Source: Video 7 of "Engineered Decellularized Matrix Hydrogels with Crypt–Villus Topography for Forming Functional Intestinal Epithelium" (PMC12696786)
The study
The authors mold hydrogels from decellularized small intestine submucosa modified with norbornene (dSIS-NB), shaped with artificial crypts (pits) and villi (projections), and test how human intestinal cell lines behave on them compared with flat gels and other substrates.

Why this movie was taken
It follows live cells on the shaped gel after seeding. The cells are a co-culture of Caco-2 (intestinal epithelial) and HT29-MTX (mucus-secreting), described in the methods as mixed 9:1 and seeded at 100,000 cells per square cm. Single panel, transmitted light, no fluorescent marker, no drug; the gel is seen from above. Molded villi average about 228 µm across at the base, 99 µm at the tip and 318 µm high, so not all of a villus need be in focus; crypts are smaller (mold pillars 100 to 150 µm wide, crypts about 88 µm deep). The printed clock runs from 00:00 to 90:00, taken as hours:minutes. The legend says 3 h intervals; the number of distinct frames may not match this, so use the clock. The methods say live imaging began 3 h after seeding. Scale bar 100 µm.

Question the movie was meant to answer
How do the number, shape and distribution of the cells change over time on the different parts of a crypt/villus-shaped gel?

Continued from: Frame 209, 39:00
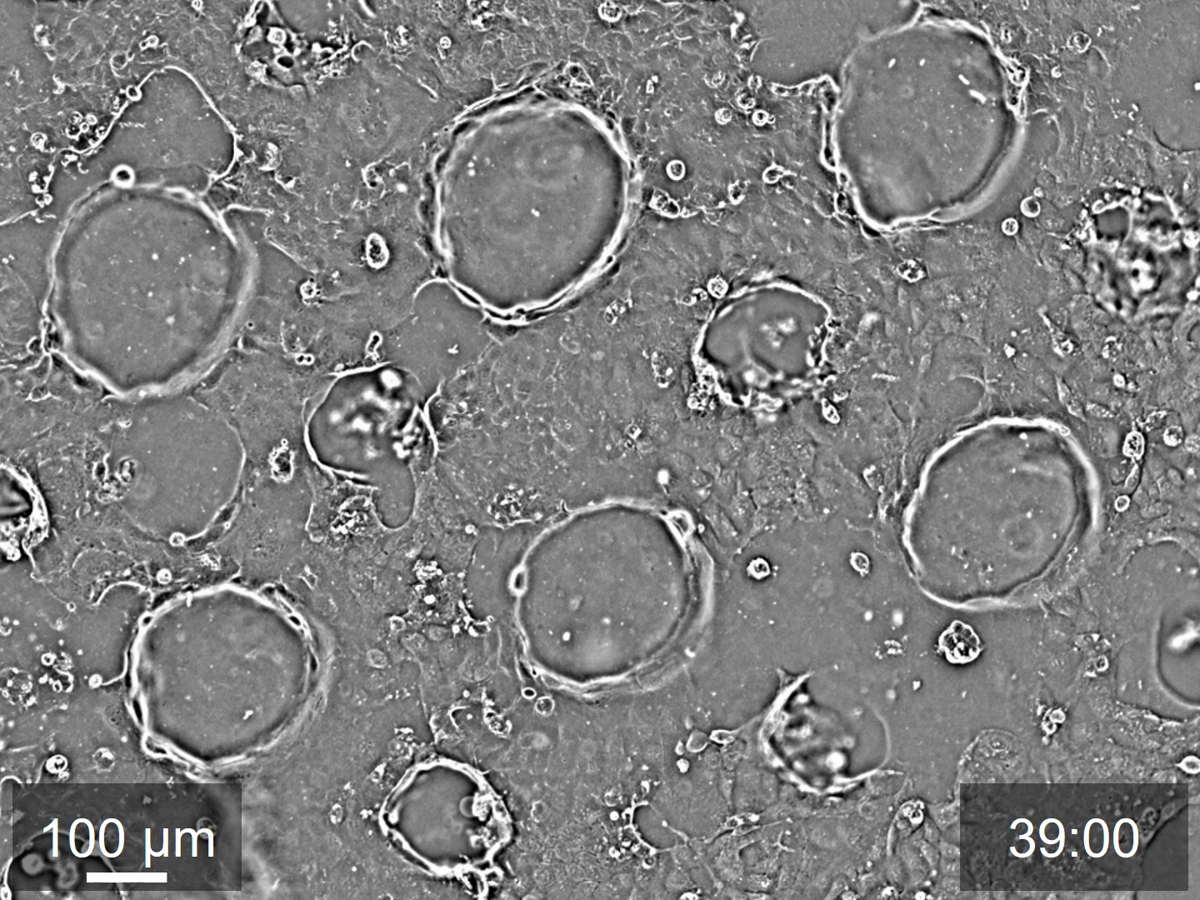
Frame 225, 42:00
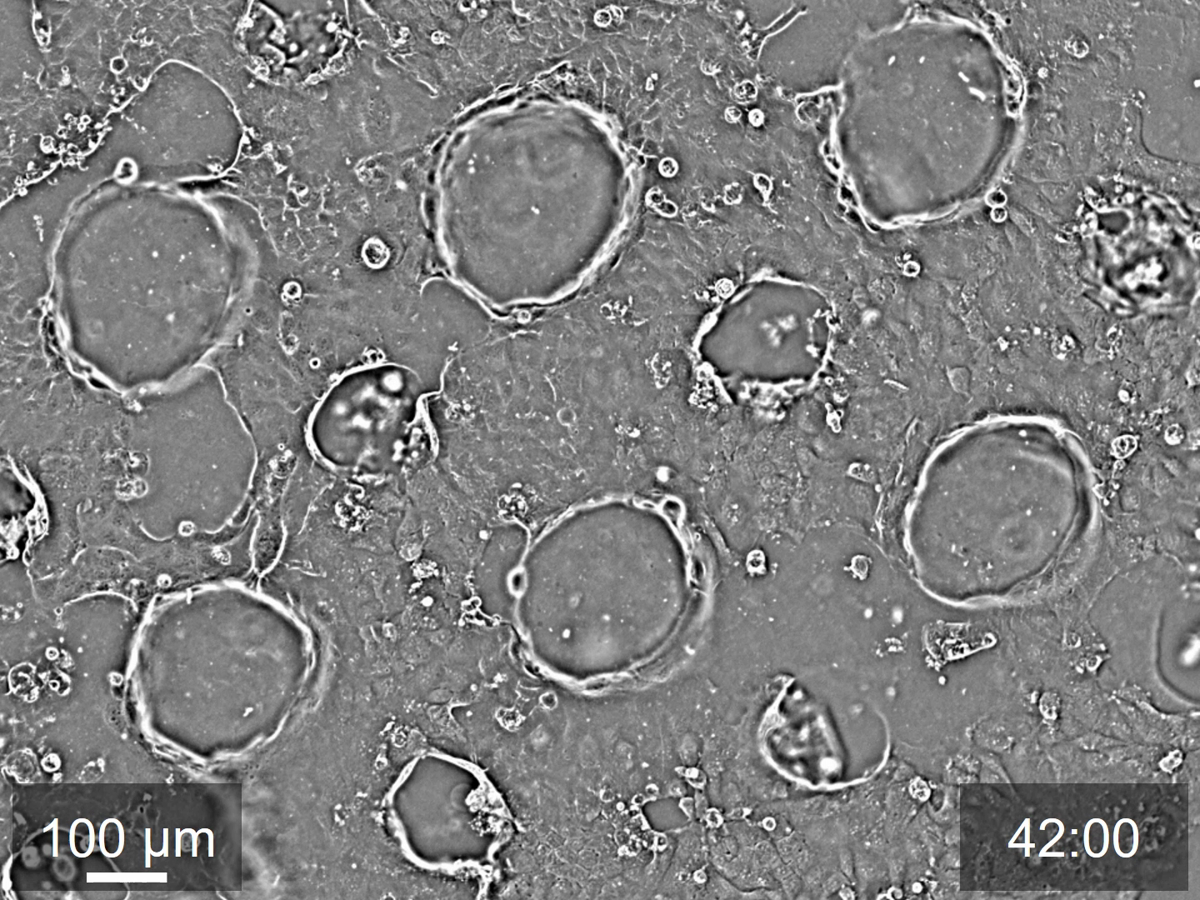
The sheets are finishing off their small gaps while larger ones stay open under tension. Cells fill the last remnant above the right villus and the pocket below the left-central crypt, and the gap near the lower edge of the field shrinks further. By contrast, the pocket below the left villus stays about the same size, keeping a smooth border that bows outward from the villus base, and the one above that villus widens. Taut strands from the adjoining sheet now converge on the lower-left villus. Villus bases may serve as anchors for actomyosin pull, but they are not required for such gaps: on this study's flat gel without villi, Caco-2 sheets also keep smooth-edged holes open for days.

On the bare gel, the compact cluster opens into an angular, flattened patch, so the dominance of cell–cell adhesion I inferred was temporary; this gel still supports spreading. In the lower-right crypt, cells gather into one half behind a nearly straight free edge, consistent with collective contraction, although some loss is possible. Villus interiors show no clear colonization in this plane, and division remains unresolved.

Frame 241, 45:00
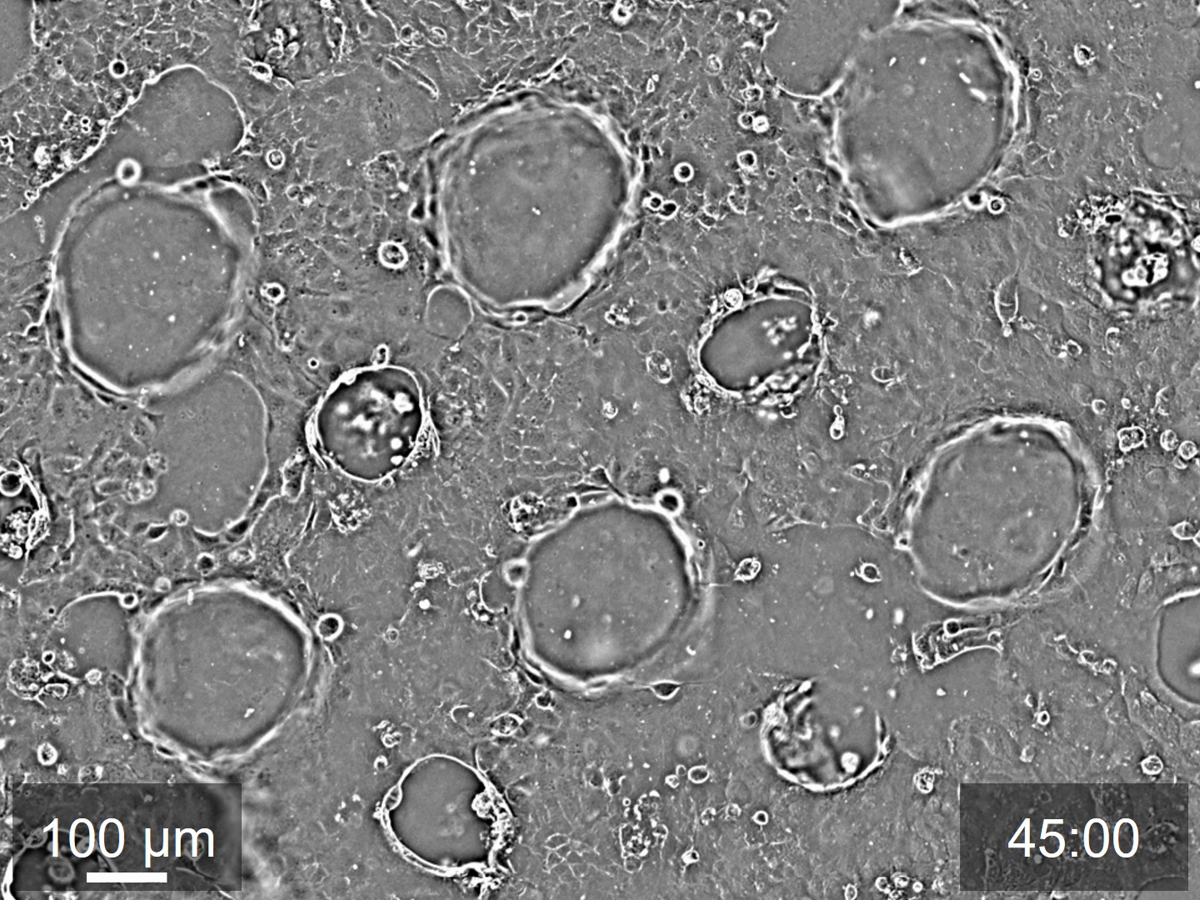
The sheets are settling into a more connected layer, with tension redistributed rather than simply rising. The strands that pulled on the lower-left villus are gone, yet the pocket below the left villus stays open and its outer edge shifts slightly toward the left-central crypt. I tied such gaps to pull on villus bases; those strands, at least, were not needed, and tension along the sheet's own edge may suffice. Below the upper central villus, an open notch becomes a small, round pocket, as expected when cells enclose a gap under even edge tension. Cell outlines form a clearer mosaic near the upper-left crypt, suggesting tighter packing, though focus may contribute.

In the lower-right crypt, the straight free edge breaks up and cells spread along the wall, so that contraction was reversible. Cells close in around the central crypt, and the strand beside the left-central crypt draws onto its rim. Villus interiors remain without clear colonization in this plane.

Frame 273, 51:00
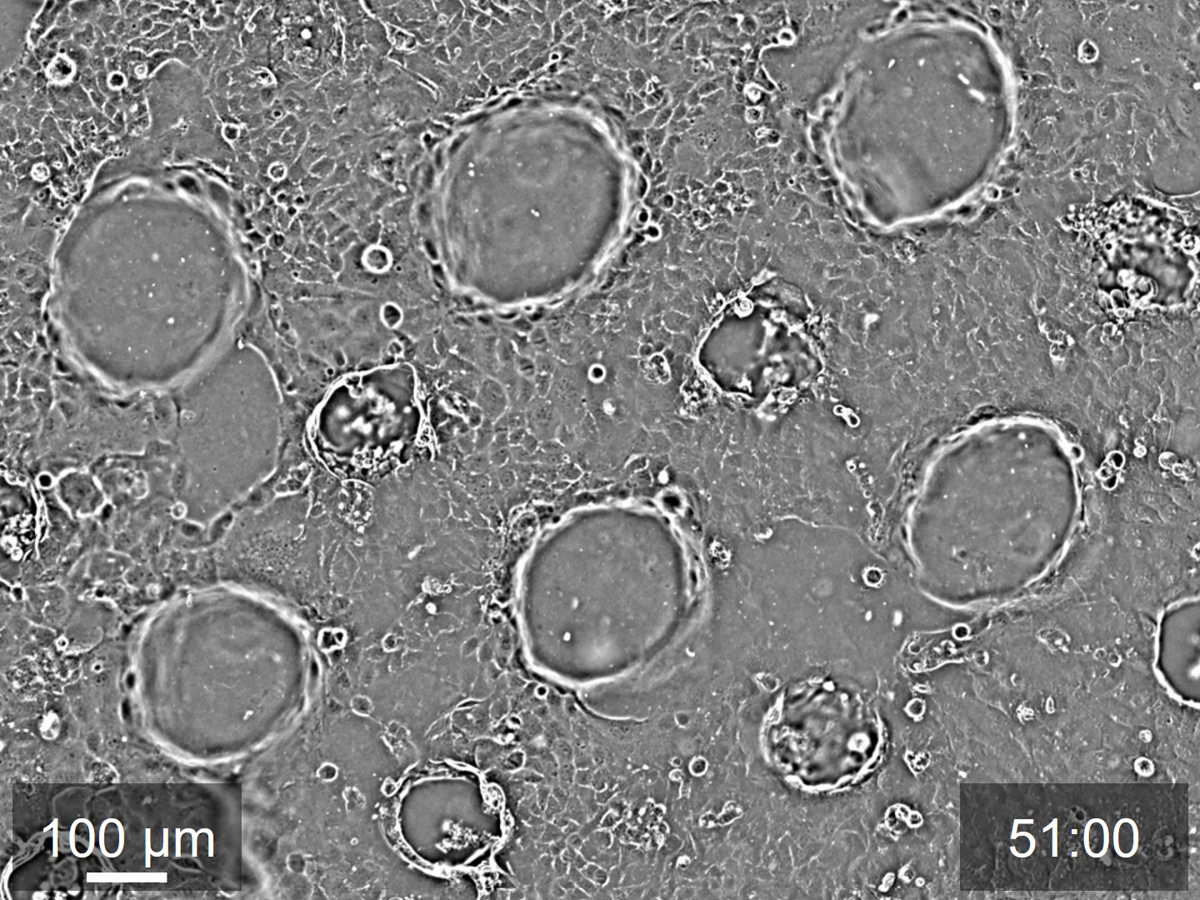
The sheets are now closing even pockets that had held taut borders for hours, mostly between 48:00 and 51:00. The gap above the left villus shrinks to a remnant, the round one below the upper central villus disappears, and those beside the lower-left and upper-right villi largely fill. A taut edge therefore doesn't mean a stable gap; crawling, edge contraction or both could close it. The pocket below the left villus instead shifts toward the left-central crypt, its inner edge advancing as its outer edge gives way, suggesting unequal pull or protrusion.

Across the upper field, clearer, tighter cell outlines reach the villus bases. Division probably contributes by now, though no mitoses can be followed at this sampling.

In the lower-right crypt, cells spread into most of the clear middle by 48:00, while the rim still has a gap, and they close the ring by 51:00. They also advance into the central crypt and, less steadily, the bottom one, so curved surfaces do not exclude spreading. Inside the lower-left villus outline a faint, changing, blurred texture begins to appear; it may be cells climbing the wall out of focus, though it is not yet clear.

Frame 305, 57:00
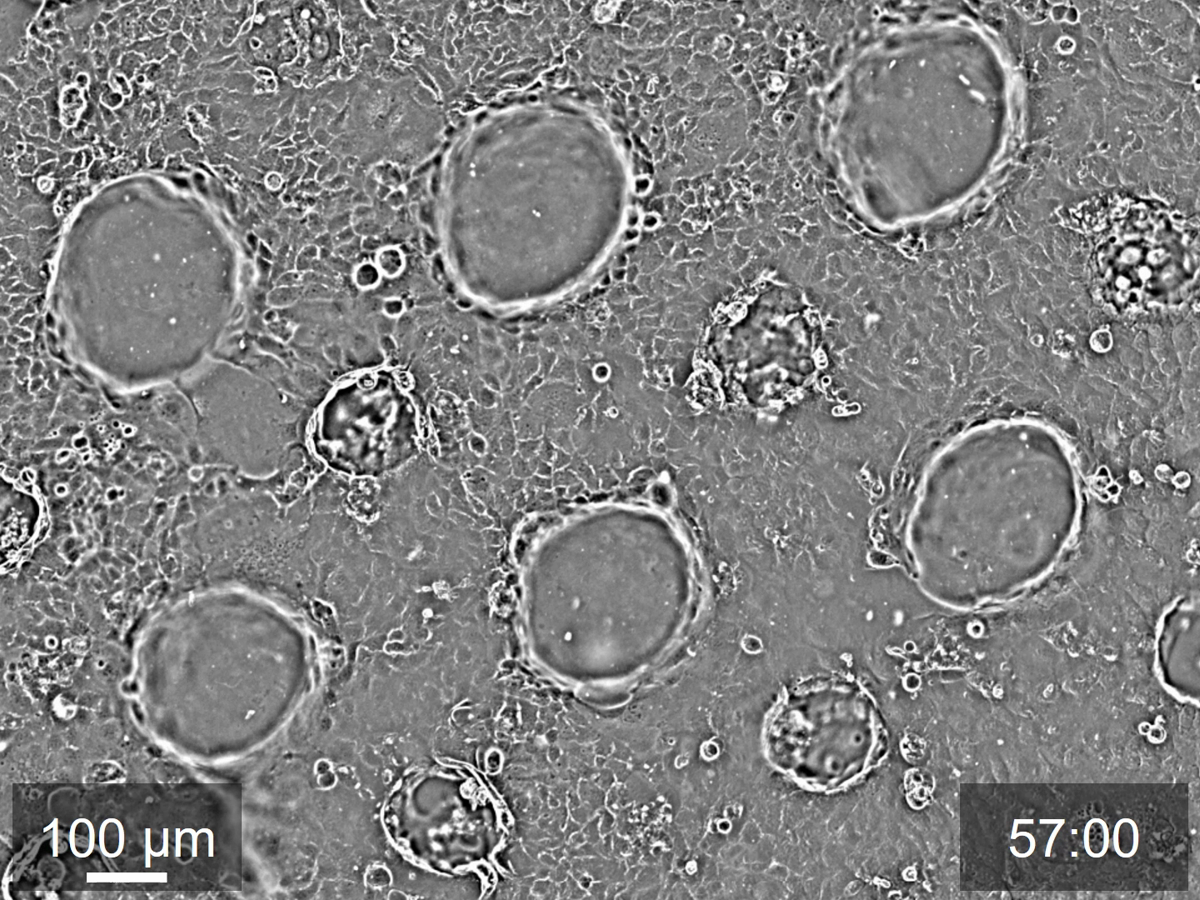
The cells are now bringing most of the flat gel and the crypts under one connected layer. The long-lived pocket below the left villus finally shrinks: by 54:00 cells fill its lower part, and by 57:00 cells on the villus side have advanced too. About half of its bare gel remains, in a gap some 120 by 140 µm that still reaches from villus base to left-central crypt. Earlier this gap mainly shifted; now advance outpaces retreat. Even edge tension and crawling could both contribute. The remnant above the left villus closes by 54:00, and between the lower central and right villi the free margin fades and featureless gel falls by about half, probably as thin cells spread across it.

Crypts fill unevenly: cells cover the clear part of the central crypt by 54:00, while the bottom crypt fills at 54:00 but shows a clear lobe again at 57:00. Both stay lumpy rather than forming a resolved lining. Near the left-edge crypt, many small round bodies appear at 54:00, then thin out among tightly outlined cells; these could be rounding or extruding cells, or vacuoles. Crowding suggests growth, but division isn't directly seen. Blurred, changing texture now appears inside the lower-left, two upper central and upper-right, and right villus outlines, consistent with cells climbing the walls out of focus.

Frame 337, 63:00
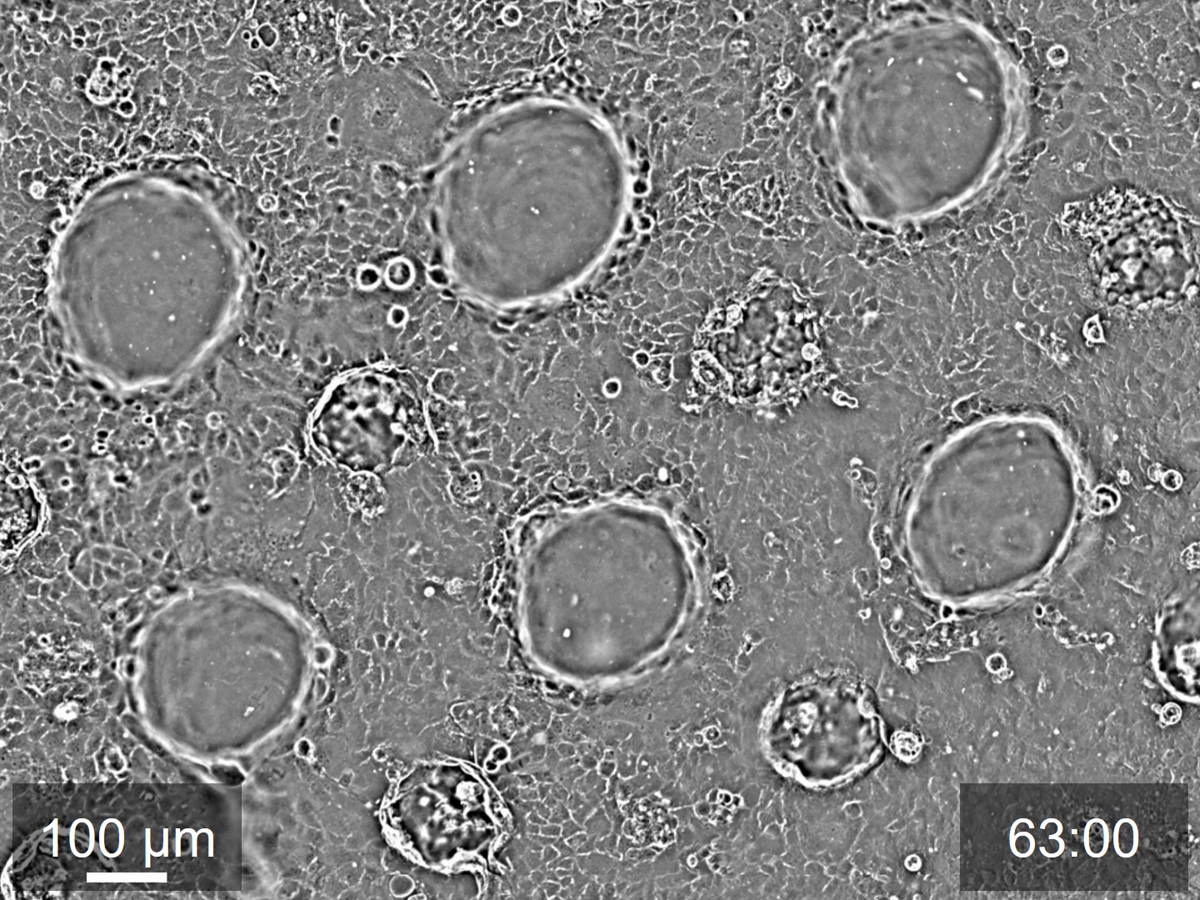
The cells have sealed the last large pocket and are now mainly packing more tightly within the joined layer. The gap below the left villus is mostly covered by 60:00, and no clear border remains by 63:00. Its taut edge gives way to protrusion, edge contraction or both. Clear cell outlines now extend through the gel beside that villus, and cells crowd several villus bases. With almost no bare gel left to draw on, division probably supplies many of them, though rearrangement also contributes.

Crypt occupation also increases. The largely clear crypt at the right edge gains clumps, and the central and right-hand crypts become more finely cobbled, suggesting broader wall contact. The left-central crypt clears on one side at 60:00, then refills, so its cells remain mobile. Inside the upper central, lower-left, upper-right and right villus outlines, blurred arcs and mottling change from frame to frame while specks in the gel stay fixed. This is best explained by cells moving on villus walls above the focal plane, though light spread by crowded cells at the base could add to it.

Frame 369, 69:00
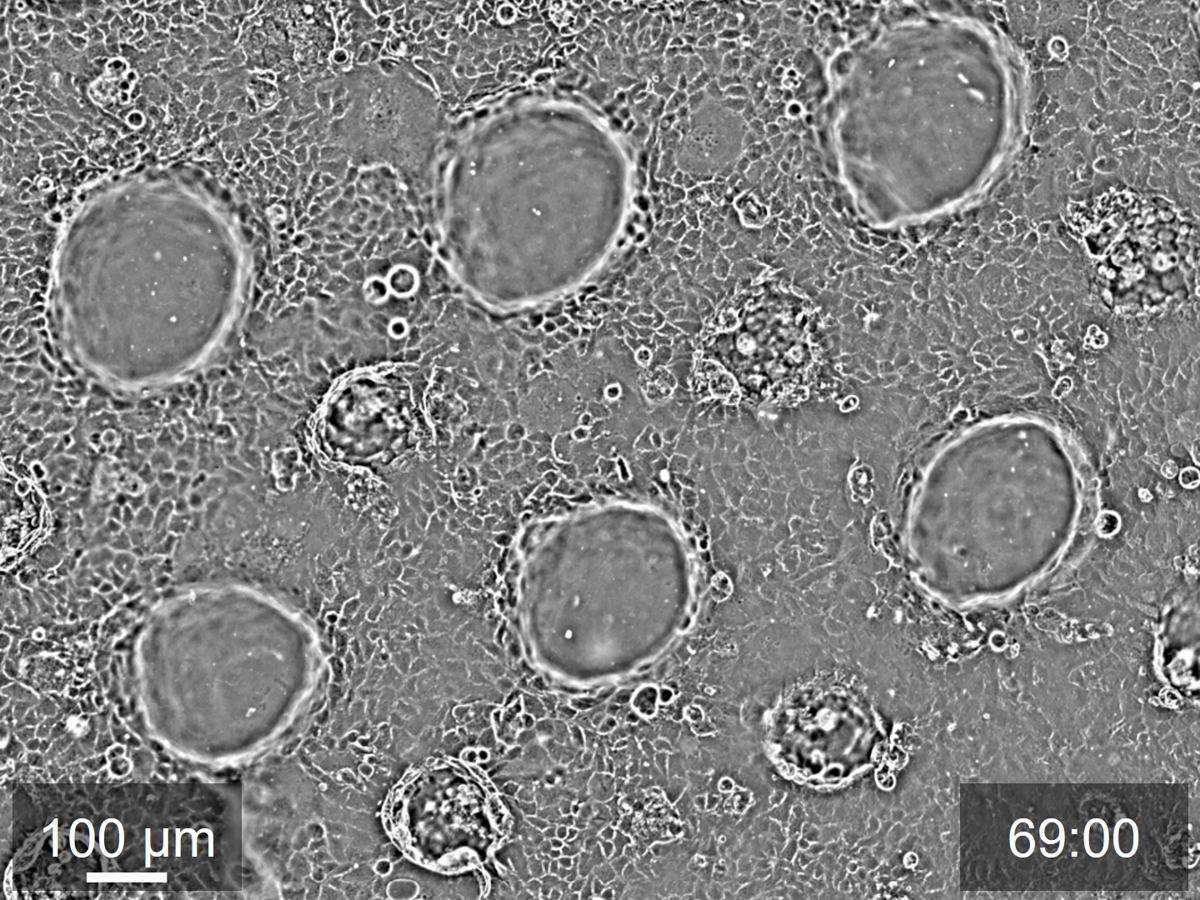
The cells have finished joining and are now packing the layer more tightly, so crowding, more than gap closure, drives the change. Sharper polygonal outlines surround the left and upper central villi, and clearer outlines also appear on the gel beside the right villus. Division probably supplies cells, although shape changes and better focus could contribute. On either side of the upper central villus, a smooth patch interrupts this mosaic. Each has one granular centre, and the one toward the upper-right villus is ringed by a single polygonal border about 85 µm across, against about 20 µm for its neighbours. These are probably single, very large flat cells rather than domes; tumour-derived lines are known to contain polyploid giant cells [PMC5923373], but ploidy can't be judged here.

The lower-right crypt changes most at its edge: its smooth, already cell-lined rim becomes finely cobbled, and the round cluster beside it turns irregular by 66:00, then lies along the rim. This suggests continuity between crypt and flat layer. Below the right villus, ragged cells draw toward the base, consistent with cohesion and contraction. Changing, blurred mottling grows stronger inside most villus outlines by 66:00, as expected if cells are spreading over the walls out of focus.

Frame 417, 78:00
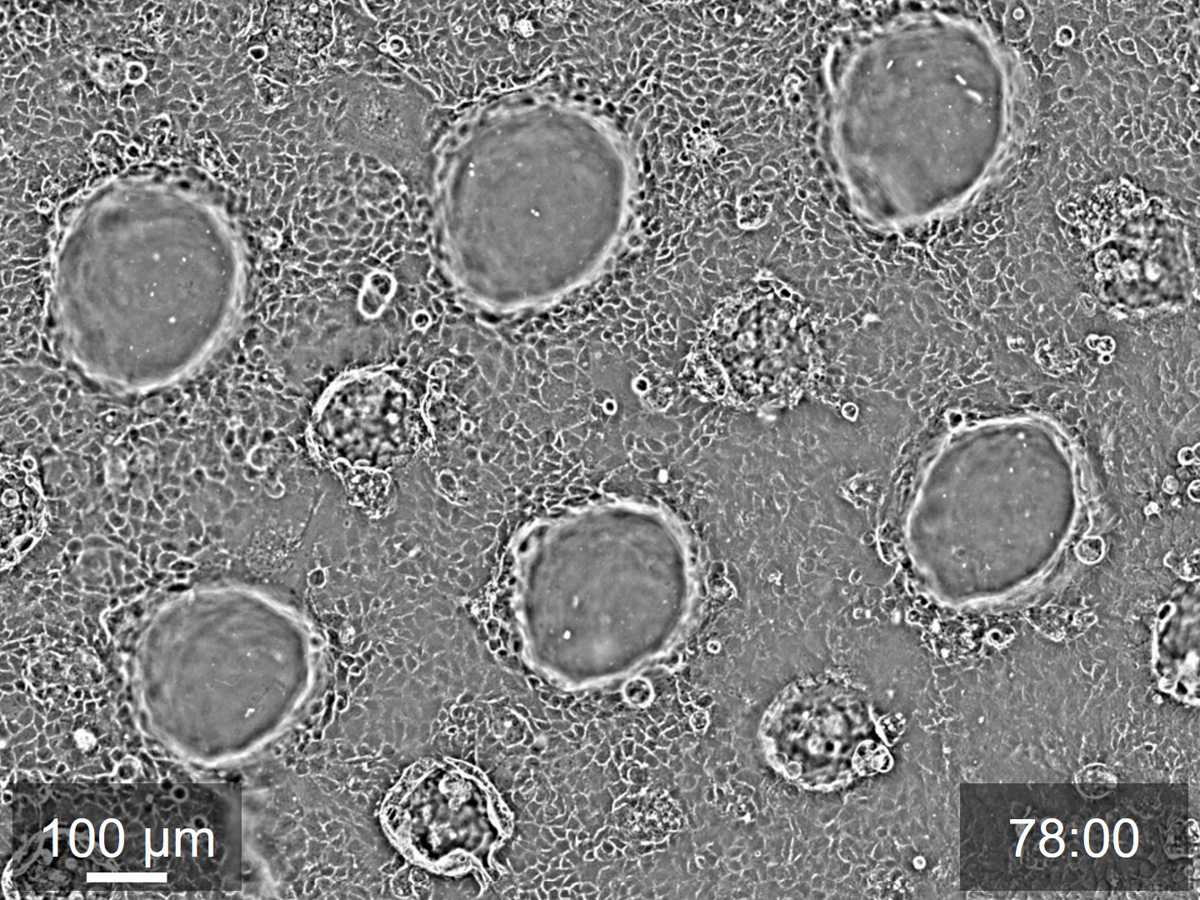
The joined layer keeps packing more densely, and one of its largest cells is lost and replaced. Between the upper central and upper-right villi, the giant flat cell is still spread at 72:00. By 75:00 it has become a compact, beaded cluster about 50 µm across, and small polygonal neighbours cover its former footprint. Blebbing, beaded bodies point to cell death, probably apoptosis, with neighbours sealing the site within three hours; violent retraction without death is possible, since no death marker is present. The other giant cell, beside the upper central villus, stays spread.

Cell–cell cohesion still reshapes clusters. Ragged cells below the right villus gather into a rounded mass by 75:00, then broaden against its base by 78:00. Those below the left-central crypt form a compact bud at its rim. The thin line nearby borders a smooth, granular-centred area rather than tying the bud to the lower-left villus, so it is probably a cell boundary or fold. Thin-walled rings appear near the lower-right edge of the field at 75:00, possibly cysts or swollen cells.

Blurred, changing mottling now shows inside all six villus outlines, lastly the left and lower central ones, consistent with cells spreading up the walls out of focus.

